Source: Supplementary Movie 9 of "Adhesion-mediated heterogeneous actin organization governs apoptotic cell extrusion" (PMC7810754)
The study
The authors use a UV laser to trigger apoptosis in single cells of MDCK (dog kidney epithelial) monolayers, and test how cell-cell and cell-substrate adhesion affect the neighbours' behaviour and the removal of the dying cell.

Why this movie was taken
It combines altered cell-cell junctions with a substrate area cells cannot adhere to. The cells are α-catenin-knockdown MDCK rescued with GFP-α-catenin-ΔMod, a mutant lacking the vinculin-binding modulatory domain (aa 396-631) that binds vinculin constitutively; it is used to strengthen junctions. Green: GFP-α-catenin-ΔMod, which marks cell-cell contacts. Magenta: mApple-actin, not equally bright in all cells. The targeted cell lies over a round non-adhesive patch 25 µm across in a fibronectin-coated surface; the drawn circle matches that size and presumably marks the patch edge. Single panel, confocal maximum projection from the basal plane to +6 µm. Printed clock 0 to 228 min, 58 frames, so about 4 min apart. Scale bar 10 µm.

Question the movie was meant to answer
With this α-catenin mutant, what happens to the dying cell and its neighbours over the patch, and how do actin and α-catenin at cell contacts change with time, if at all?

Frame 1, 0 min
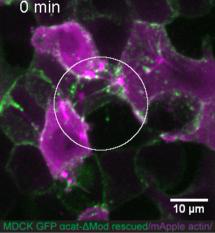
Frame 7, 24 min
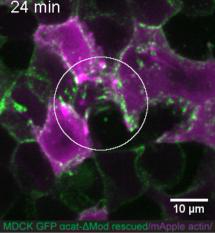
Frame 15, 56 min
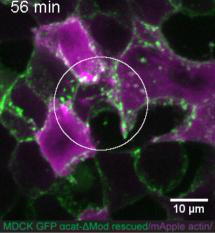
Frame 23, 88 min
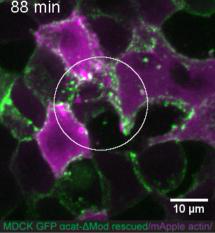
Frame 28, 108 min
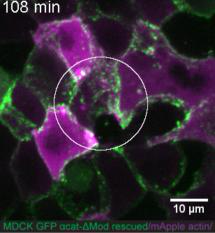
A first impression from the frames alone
The closing 'target footprint' may be a lobe of the living dark cell that drains away. Seen: no ΔMod contact separates the area from the dark cell on its right in any frame shown. The two darknesses meet below the wedge tip. As the area shrinks to a round body (frames 30-33) and a slit (frame 38), it stays open toward that dark cell, and the wedge between them retracts and flattens instead of pushing in. No blebs, fragments or expelled body appear. Inference: a saddle-shaped cell may be withdrawing one lobe from a surface it cannot grip, which would be a cell-shape change or neighbour exchange and not an extrusion. If so, the roughly three-hour closure time is not an extrusion time, and the target could be another cell, such as the dim central one. The dark cell may carry too little reporter to show a real contact.

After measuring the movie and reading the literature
Missing cell border is probably a labelling limit
In this one movie the dark area that closes over the non-sticky patch looks joined to its dark neighbour, but one real cell border nearby is just as faint for most of the time and a dim green band lies between the two at the very start, so the missing border is weak evidence that a living cell is pulling back a lobe, though the movie cannot prove death either.

The question is whether the dark area closing over the non-adhesive patch is the dying cell, or a lobe of the equally dark living cell on its right. The decisive tests (death marker, membrane dye, side view, laser position) cannot be run on this file, and this is one event in one movie.

The appearance is real. Thresholding gives one dark region, lobe plus right cell, until about frame 37. The lobe shrinks from roughly 2000 px to about 120 px by frame 34, through a small round body at frames 29-33. No strong α-catenin contact crosses the neck.

The absence carries little weight. In frames 1-2 a faint green band lies at the neck, peaking at 31 against 12-14 on both sides. At 7-10 px from bright contacts the neck reads about 20 against 14, but nearer to them the difference is small or absent from frame 3, and no two-source haze model was fitted. The band is therefore likely, not certain. Second, the weakest point between lobe and right cell is equal to, or within 1.9 grey levels of, that between the lobe and the plainly separate lower-left cell in 8 of 10 time blocks. A contact that weak would be missed. Against this, it is clearly weaker in frames 25-30, and weaker than two brighter borders in all 10 blocks. The drawn circle and its compression noise cross the neck. Transient transfection of the reporter makes dim contacts expected.

Other details need correcting. The wedge first pushes in about 6.4 µm by frame 16 and only then retreats. A bright spot stays with the lobe and round body in 37 of 37 frames, and a second punctum appears at frames 34-37; both are unidentified. A body expelled above +6 µm would be unseen.

If the lobe drained sideways the right cell might grow. From frame 7 to 46 the lobe loses about 1250 px and the right cell beyond x=150 gains about 100, but everything right of the moving neck gains more, up to 528 px by frame 34. With height unseen, this is only suggestive.

I favour two dim cells with an unresolved contact (about 75%), with a withdrawing living lobe at about 15%. Colour differences failed single-region controls and are not used.

The reader is right that the movie alone cannot prove death or expulsion: no caspase label, no side view, and no visible asterisk though the caption mentions one. The paper calls the event successful extrusion. Nothing new remains beyond that caution.

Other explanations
R1. A living saddle-shaped cell withdraws a lobe. For: one connected dark region to frame 37; barrier lower than most known borders, clearly so in frames 25-30; pixels right of the neck increase. Against: the frame 1-2 band, one equally faint known border, small gain beyond x=150. About 15%.

R2. The target is another cell, such as the dim central one. For: no mark in the frames. Against: the central cell persists and spreads while the dark area closes. About 5%.

R3. The dark area is a hole or fluid gap over the patch. For: very low signal in both channels; dark holes open over a patch in Movie 4. Against: a spot sits inside it in 37 of 37 frames, which debris could also explain. About 5%.

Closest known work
PMC7810754 (source; opened): the same event, called successful ΔMod extrusion. It does not, in the passages read, discuss the unlabelled border.
PMC4309897 (opened, passages): closure of non-adherent gaps in keratinocyte sheets by actomyosin contraction and remodelling of suspended tissue. Same kind of surface and closure; no dying cell and no withdrawing lobe.
PMC4510701 (not opened; abstract opening): gap geometry and closure.
A search for living epithelial cells retracting from a non-adherent area found no close match, weak evidence.
What is left as new: only a caution that target identity is not independently shown in this one movie.

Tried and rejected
1. Colour difference (green minus magenta) as proof of two cells. Lobe minus right cell was positive in 27 of 27 frames (2.4 to 7.1), but halves of single regions differed as much (topmost dark cell -3.7, lobe -4.1), and the fitted border did not move reliably (rho -0.28, p 0.12). Rejected.
2. Sign change of colour in a fixed neck box (+5.2 to -7.5), read as the right cell advancing. Rejected: compression blocks, nearby magenta contacts, similar shift in the lower cell.
3. A neck reading of 21.0 to 37.6 in frames 19-22 was not used for a contact: the fixed box lies near a bright contact.
4. The first spot tracker jumped to bright borders; the second was wrong after frame 28 and was replaced by the a check search.
5. First minimum-barrier test failed on its bounds; rerun.
6. The spot as a laser-damage mark: not testable.
7. Not run: a fitted two-source haze model for the frame 1-2 band.

